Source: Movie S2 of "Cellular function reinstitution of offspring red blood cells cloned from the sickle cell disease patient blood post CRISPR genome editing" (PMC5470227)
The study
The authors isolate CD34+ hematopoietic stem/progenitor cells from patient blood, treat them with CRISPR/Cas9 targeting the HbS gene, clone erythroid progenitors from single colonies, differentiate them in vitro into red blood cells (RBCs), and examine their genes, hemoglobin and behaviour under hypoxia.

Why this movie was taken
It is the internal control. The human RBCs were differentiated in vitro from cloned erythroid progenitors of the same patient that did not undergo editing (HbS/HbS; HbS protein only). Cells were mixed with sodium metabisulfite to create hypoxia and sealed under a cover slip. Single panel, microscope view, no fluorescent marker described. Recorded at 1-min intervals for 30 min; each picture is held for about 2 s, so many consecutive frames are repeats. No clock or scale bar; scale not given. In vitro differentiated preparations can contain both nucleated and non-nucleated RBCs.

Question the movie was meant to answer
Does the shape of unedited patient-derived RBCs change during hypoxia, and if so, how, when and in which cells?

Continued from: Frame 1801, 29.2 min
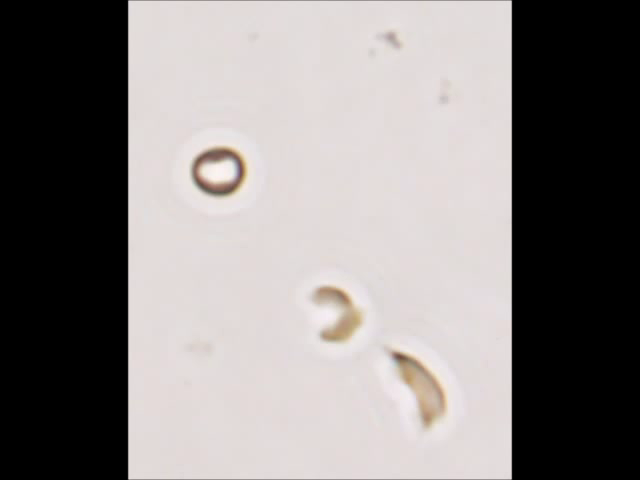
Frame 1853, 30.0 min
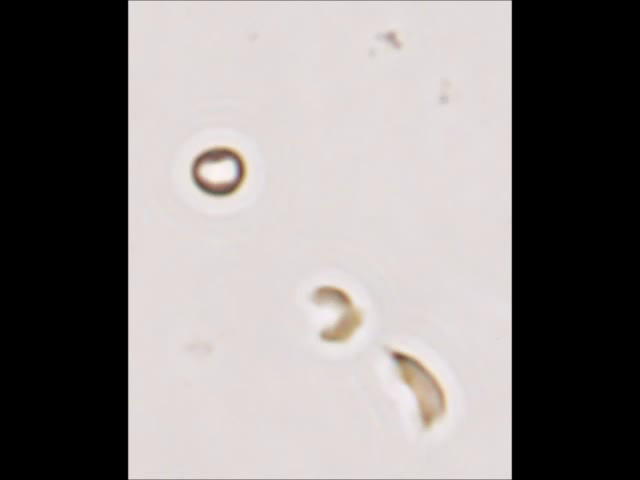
The three HbS-only cells finish the recording without further change: the crescent keeps its angled arms and open notch, the blade its curve and faint tip extension, and the cup-shaped cell its round rim. These pictures repeat a single exposure, so they confirm the end state but add no new evidence about whether HbS fibers are still growing inside.

As the unedited control, the movie shows that red cells made in culture from this patient can sickle under metabisulfite, probably through HbS polymerization, and that the two deformed cells show no recovery by the end. It also sets a limit on the comparison with edited cells. One HbS-only cell stayed round for about twenty-nine minutes after its first neighbour collapsed, and in another study only about half of cultured HbS cells sickled during 30 minutes in metabisulfite (PMC3832362). A single round cell would therefore not prove correction; that would take the fraction sickling across many cells, together with their genotype and hemoglobin content.

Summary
Deoxygenated HbS can polymerize after a concentration-dependent delay, and its fibers stiffen and deform the red cell. Three apparently enucleated, HbS-only cells took different courses under metabisulfite. At 0.0 min, two had smooth, rounded outlines and one was already a half-moon, either folded or partly polymerized. At about 1 min the smaller dimpled cell had caved in on one side and become an open crescent. At about 2 min, in the very next picture, the half-moon had become a narrow blade nearly a fifth longer than before, with a sharp tip. Each main change fell between successive pictures one minute apart, probably because fibers grew rapidly after nucleation. Both cells then nearly stopped changing, apart from a tip on the blade that drew out into a faint extension by about 8 min, and neither rounded up by 30.0 min, consistent with persisting polymer. The third, cup-shaped cell kept a round rim throughout while its hollow slowly widened, mostly in the first several minutes. It may be more dilute, still awaiting nucleation by chance, or hold polymer that does not deform its membrane. All three cells also darken slowly after 2 min, but nearby debris darkens too, so the cause is not shown.

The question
Yes, in some cells: two of the three unedited cells visibly changed shape. The dimpled cell sickled by about 1 min and the half-moon narrowed into a blade by about 2 min; both forms persist at 8.6, 15.6, 23.3 and 30.0 min. The cup-shaped cell did not sickle, as its round rim in the same frames shows.

The movie answers clearly that shape can change and how, but only partly when and in which cells. Metabisulfite was added before recording, one cell was already distorted, and three cells give no reliable frequency. A holdout is not unusual: in the companion recording of patient blood about half of the cells in view also stay round for 30 min, and in another study 53% of cultured HbS cells sickled in 30 min of metabisulfite (PMC3832362). A fourth cell only grazed the view at about 1 min. No nucleated cell was evident, so that class is untested. Polymerization is inferred from shape.

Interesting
1. The cup-shaped cell outlasts its first neighbour by about 29 minutes. The difference is certain, its cause unknown. Measuring single-cell volume, hemoglobin mass and reticulocyte markers before deoxygenation, then timing many cells, would separate dilution from chance nucleation. Absorption spectra would test whether it deoxygenated; its darkening cannot, because nearby debris also changes tone and non-sickling edited cells in the companion recording darken as well.

2. The crescent opens through its former dimple, leaving two angled arms joined by a narrow bridge. Two fiber domains may meet there, with thin membrane perhaps still spanning the notch. Confidence in the shape is high, in the domains low. Polarization microscopy would show fiber alignment, and a membrane dye would show where the membrane went.

3. The blade's tip draws out over several minutes, and a faint extension shows from about 7.8 min. Fibers may push out a membrane spike, as seen on some cultured HbS cells elsewhere (PMC3832362); in other work such spikes can shed vesicles, although no shedding was seen. Confidence is moderate that it exists, low on its cause. High-resolution membrane and spectrin imaging during reoxygenation would test whether it retracts or breaks off.

